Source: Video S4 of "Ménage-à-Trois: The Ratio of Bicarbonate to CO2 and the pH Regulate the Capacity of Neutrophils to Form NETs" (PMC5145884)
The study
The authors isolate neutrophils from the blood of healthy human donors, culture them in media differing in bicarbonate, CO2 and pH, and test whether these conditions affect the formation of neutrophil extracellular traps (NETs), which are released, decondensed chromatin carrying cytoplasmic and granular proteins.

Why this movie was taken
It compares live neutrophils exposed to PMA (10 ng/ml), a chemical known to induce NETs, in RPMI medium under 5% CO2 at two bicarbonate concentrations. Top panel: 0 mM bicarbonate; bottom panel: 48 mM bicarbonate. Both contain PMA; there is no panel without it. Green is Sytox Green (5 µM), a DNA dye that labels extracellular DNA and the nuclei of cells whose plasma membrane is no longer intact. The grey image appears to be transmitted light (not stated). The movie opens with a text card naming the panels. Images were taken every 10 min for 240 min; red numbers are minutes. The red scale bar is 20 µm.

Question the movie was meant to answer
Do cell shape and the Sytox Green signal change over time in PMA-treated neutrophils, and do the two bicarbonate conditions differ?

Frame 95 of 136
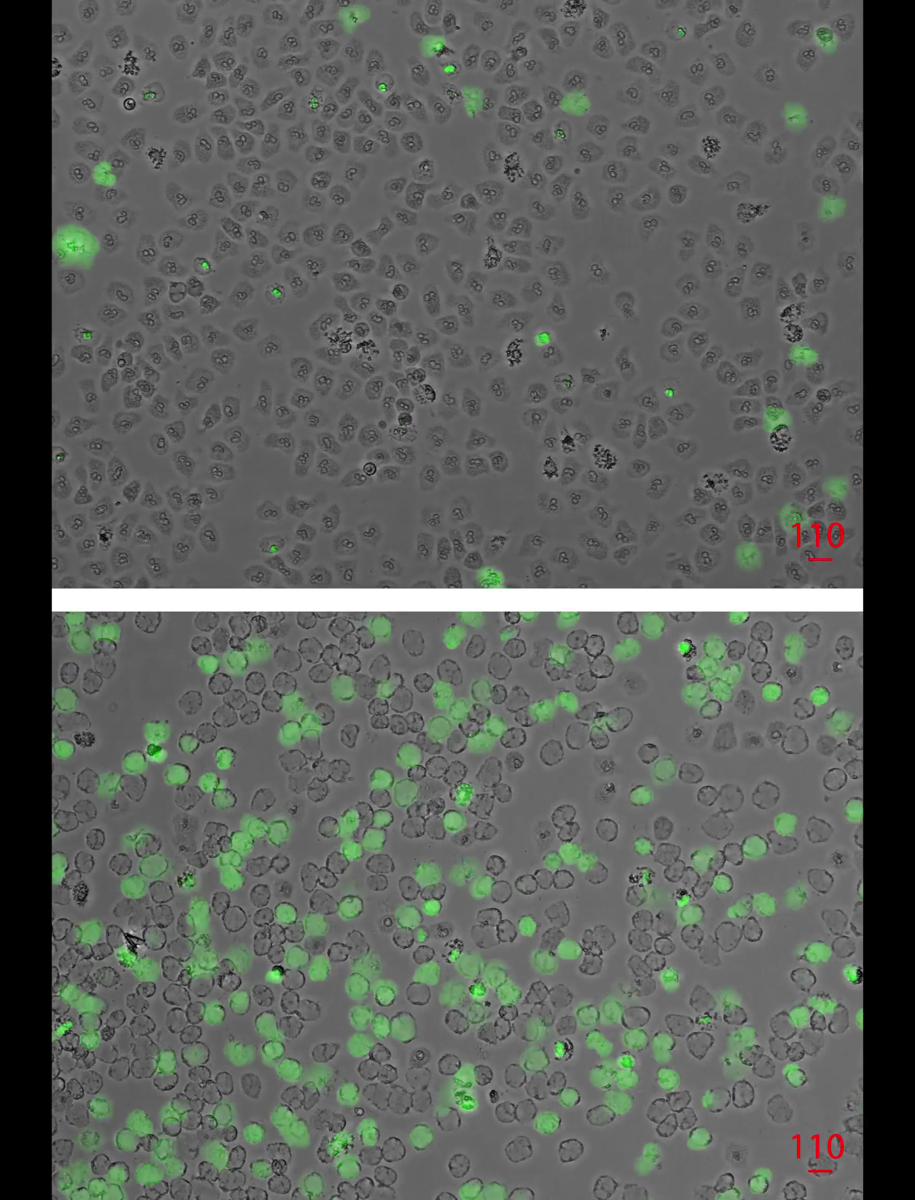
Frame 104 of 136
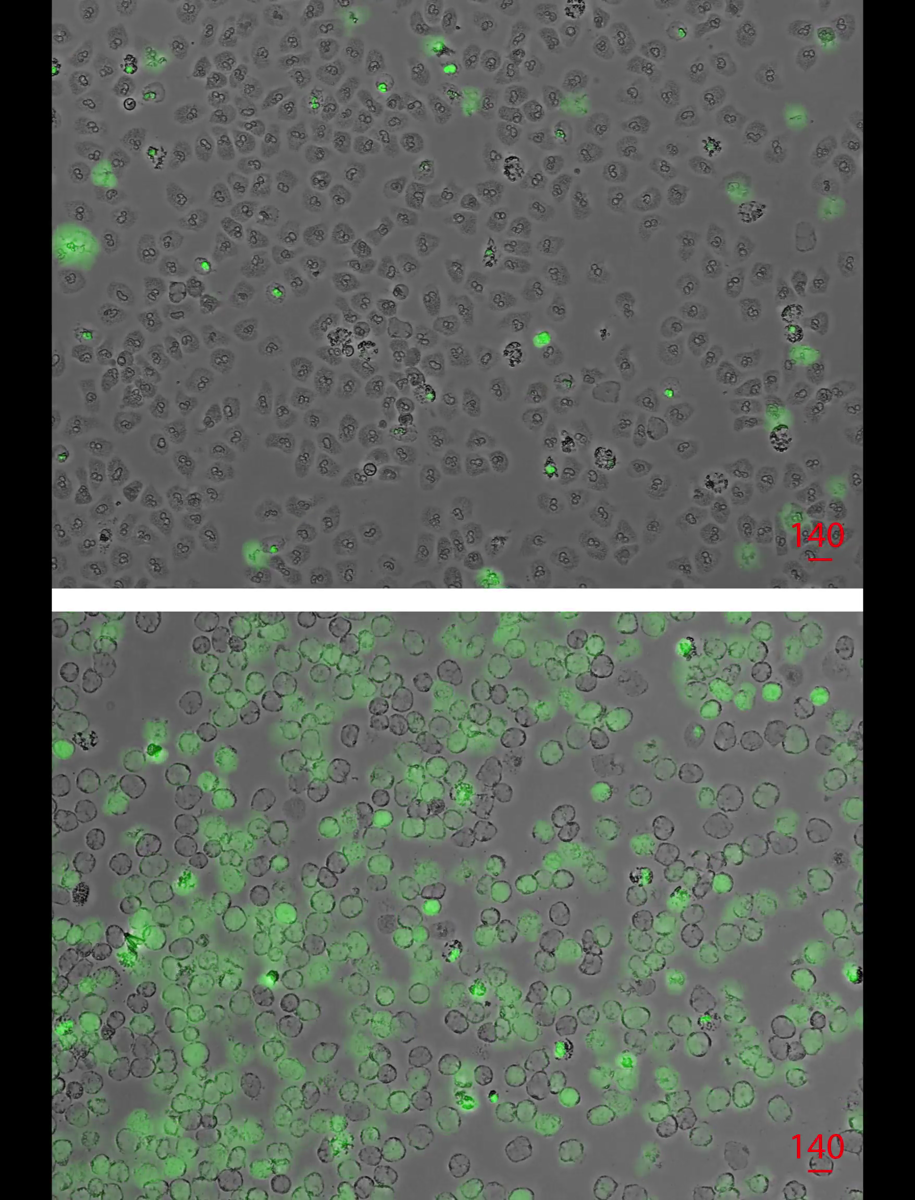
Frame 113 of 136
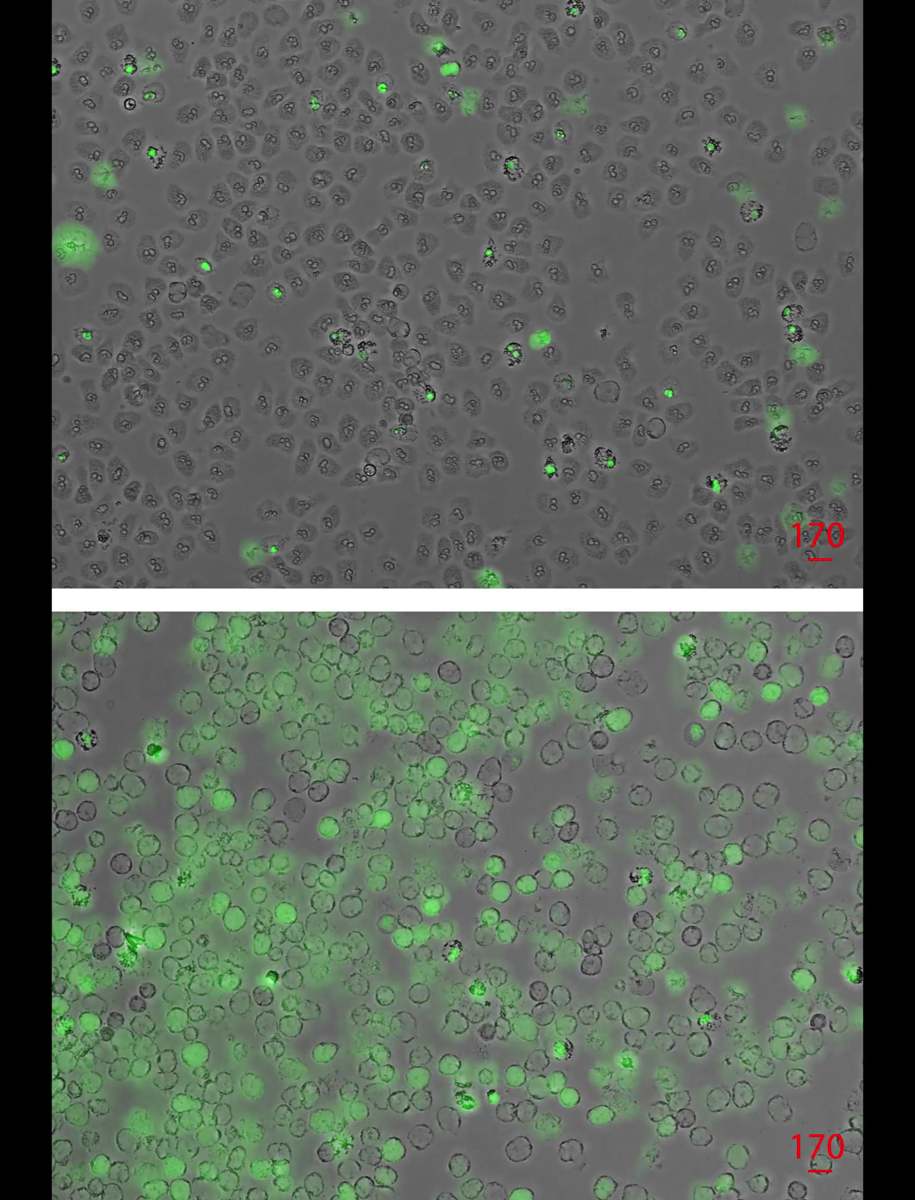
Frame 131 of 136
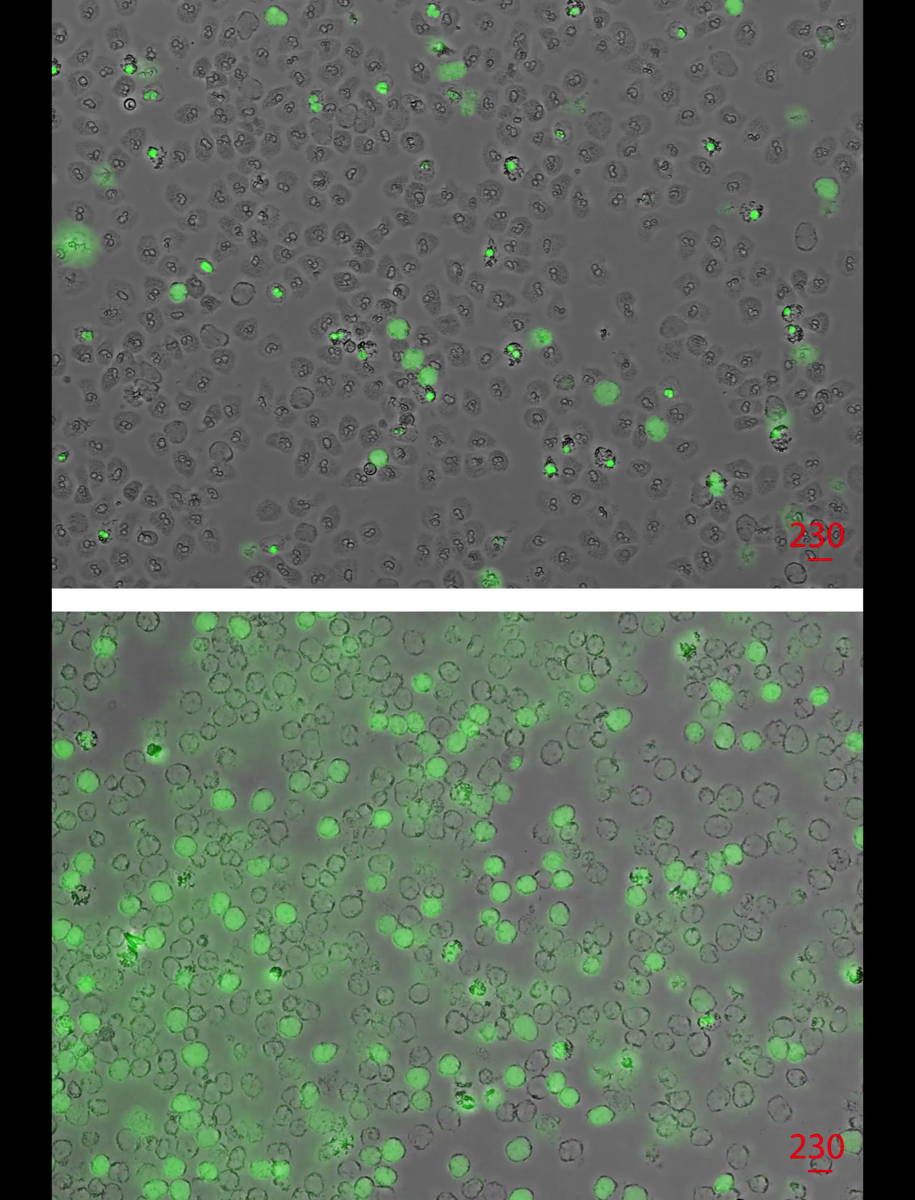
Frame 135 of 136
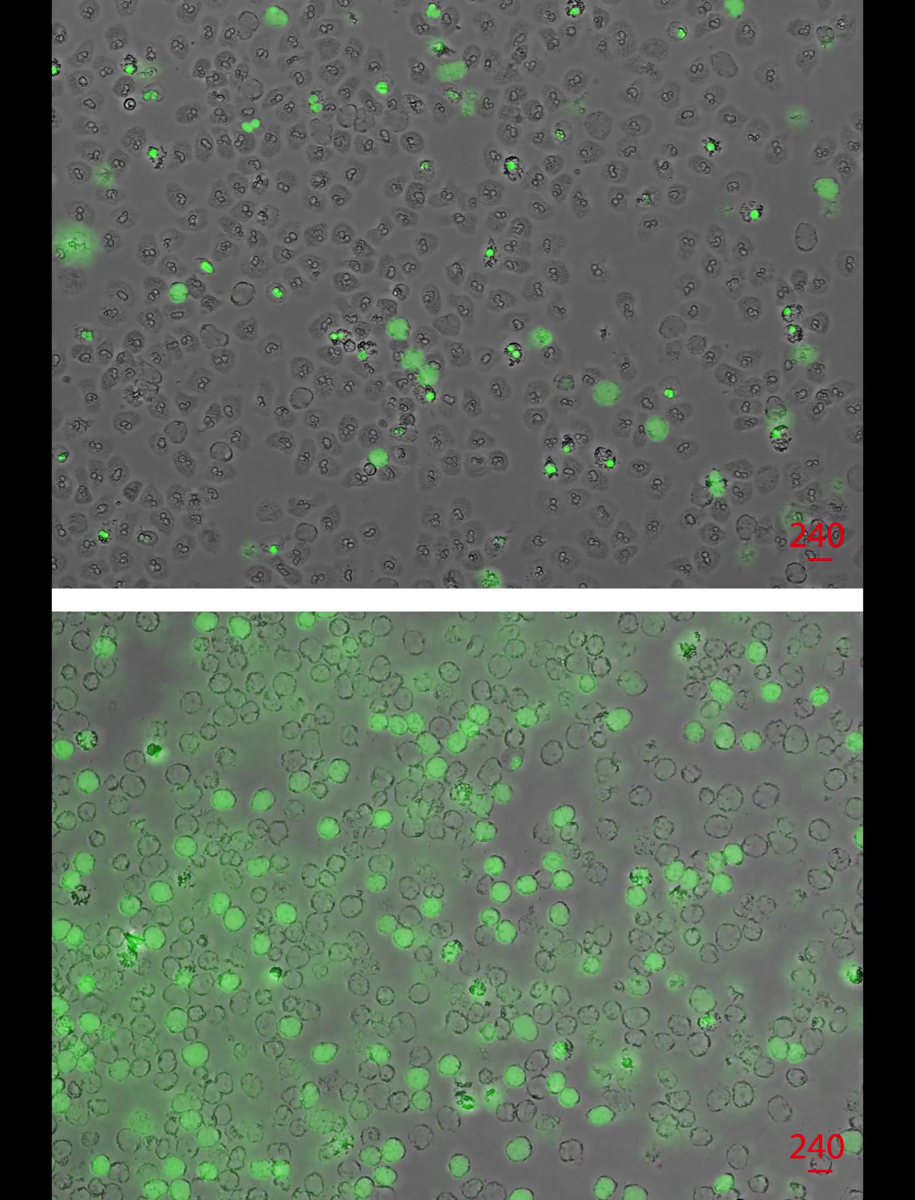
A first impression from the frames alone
Late-rupturing neutrophils often hold their swollen DNA as sharp discs, while early-rupturing ones disperse it. Seen: many discs stained by 110-120 min fade into haze within about 30 min, leaving pale outlines. Many discs that become bright from about 140 min stay sharp and bright to 240 min, an hour or more. Shorter follow-up does not explain this. Inference: late cells may process chromatin less completely (less elastase, histone cleavage or PAD4 activity), keep a stronger lamin or cortical remnant, or have died by another route. Signal depletion is a weak alternative, because late discs are often the brighter ones. If real, Sytox positivity overcounts NET release in a time-dependent way.

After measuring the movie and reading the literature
Slowly staining neutrophils keep their swollen DNA
In one movie panel of PMA-treated human neutrophils at 48 mM bicarbonate, most cells that take up the DNA dye gradually after 90 min keep their DNA as a sharp disc (57 of 75), while most that light up in one 10-min step lose it (120 of 129), so how the dye enters separates the fates better than when it enters; the cause is untested.

What cannot be tested comes first: the movie has no membrane, lamin or histone label, so tear, leak and chromatin state cannot be told apart. The result below is a correlation in one panel.

The first reader saw that late-opening neutrophils often keep their DNA disc while early ones lose it. In its own time bins this is modestly true: 39 of 172 discs first stained at 90-130 min are still bright at 240 min, against 40 of 98 at 140-180 min. But most late discs are lost too. The very earliest discs are still bright an hour later (41 of 51), and those that do fade take about 60-75 min, against 20-30 min after 90 min. When only cells with a flat trace before staining are used, the time trend nearly disappears (25 of 117 vs 24 of 90), so haze and neighbour glow may produce much of it.

The way dye enters separates the fates better. After 90 min, 57 of 75 cells with a small one-step rise keep their disc, and 120 of 129 with a large rise lose it. AUC is 0.86, against 0.58 for onset time. This survives in isolated cells (16 of 18, 31 of 34) and among cells first seen in the same frame, which argues against crowding and dye shortage. There are 27 exceptions among these 204 cells, and the link is absent before 50 min.

In sampled grey images, most cells of both kinds lose their lobes and form a swollen outline before dye appears. My best guess is that kept cells leak slowly while lost cells tear, at about 45%. Less-processed chromatin remains open.

Slow entry goes with retention in three of five other panels, one with few lost cells and one weakly. Fast entry followed by loss within an hour does not repeat: 0 of 7, 2 of 22, 2 of 16, 11 of 120 and 6 of 25. So this is not a general rule.

The paper uses the movie for overall externalization. Its Fig. 5 shows both discs and veils, without timing. Sytox-positive neutrophils that never release DNA are known after bacterial toxins; swelling before rupture is known for PMA; and slow DNA loss through porous membranes after ionomycin runs against a simple rule. What is left as new is the link between dye-entry speed and fate among PMA-treated neighbours. One relevant paper could not be opened. A membrane dye, faster frames and sized dextrans would decide.

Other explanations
1. Chromatin state (first reader: less elastase, histone cleavage or PAD4, or a lamin or cortical remnant). FOR: tighter chromatin could both stay and bind dye slowly; Fig. 5C shows citH3 in only some nuclei. AGAINST: kept discs fill the swollen outline. No label, so untested. About 30%.
2. Primary leak or necrosis, another death route. FOR: Sytox-positive cells without release are known. AGAINST: kept cells swell like the others. About 12%.
3. Dye shortage. FOR: early peak brightness falls from 88 to 41 with onset time, so it may shape the time trend. AGAINST: same-frame cells differ in rise and kept discs brighten while haze grows. About 5% for the fates.
4. Focus, drift, bleaching, display. AGAINST: no drift, sharp grey outlines while green fades, kept discs do not bleach, Methods state z-projection. About 3%.
5. Neighbour signal or tracking. FOR: neighbours share fate (0.66 vs 0.54, p=0.003). AGAINST: same separation in isolated cells; density does not differ (p=0.57). About 5%.
For the onset trend alone, haze hiding dim late flashes or neighbour glow is a serious rival (about 40%): the trend nearly disappears with flat pre-traces.

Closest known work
Nearest, PMC5529471 (opened): live Sytox Green imaging of human neutrophils. Same: some cells become Sytox-positive and never release NETs, so Sytox overcounts. Differs: those cells follow S. aureus toxins, are small (under 68 µm2) and lack citH3. LEFT AS NEW: under PMA, among neighbours with swollen chromatin, the speed of dye entry goes with keeping or losing the DNA.
PMC6138659 (opened): PMA; chromatin fills the cell, then the membrane ruptures at about 116 min. Same order; no slow-leak class in the passages read.
PMC5423591 (opened): ionomycin makes membranes porous to PI and DNA then leaks slowly; in necrosis or apoptosis DNA stays inside. Porous membrane with slow DNA LOSS there runs against a simple 'slow leak keeps DNA' rule; compares stimuli, not neighbours.
PMC8458647 (opened): oxidised lipid and elastase in NETosis and NET formation; no matching tracks in passages read.
PMC5816902, PMC5767187 (abstracts only): higher pH promotes NETosis.
PMC7132277 (tried, not in the open collection): unread, so a prior report there is not excluded.

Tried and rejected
Grey texture as a swelling clock failed (lag -10 min in nearly all cells): uninformative. Grey motion was threshold-dependent: not relied on. Early fraction of maximum (77 of 83 kept slow, 176 of 188 lost fast) is partly circular and was replaced by the absolute one-step rise. Local density, drift, focus and bleaching rejected. Duplicate tracks and neighbour glow tested and do not remove the result. Ring contrast before dye (13.9 kept, 6.1 lost) was not corrected for neighbours and is not relied on. A general rule across movies is rejected for fast entry.

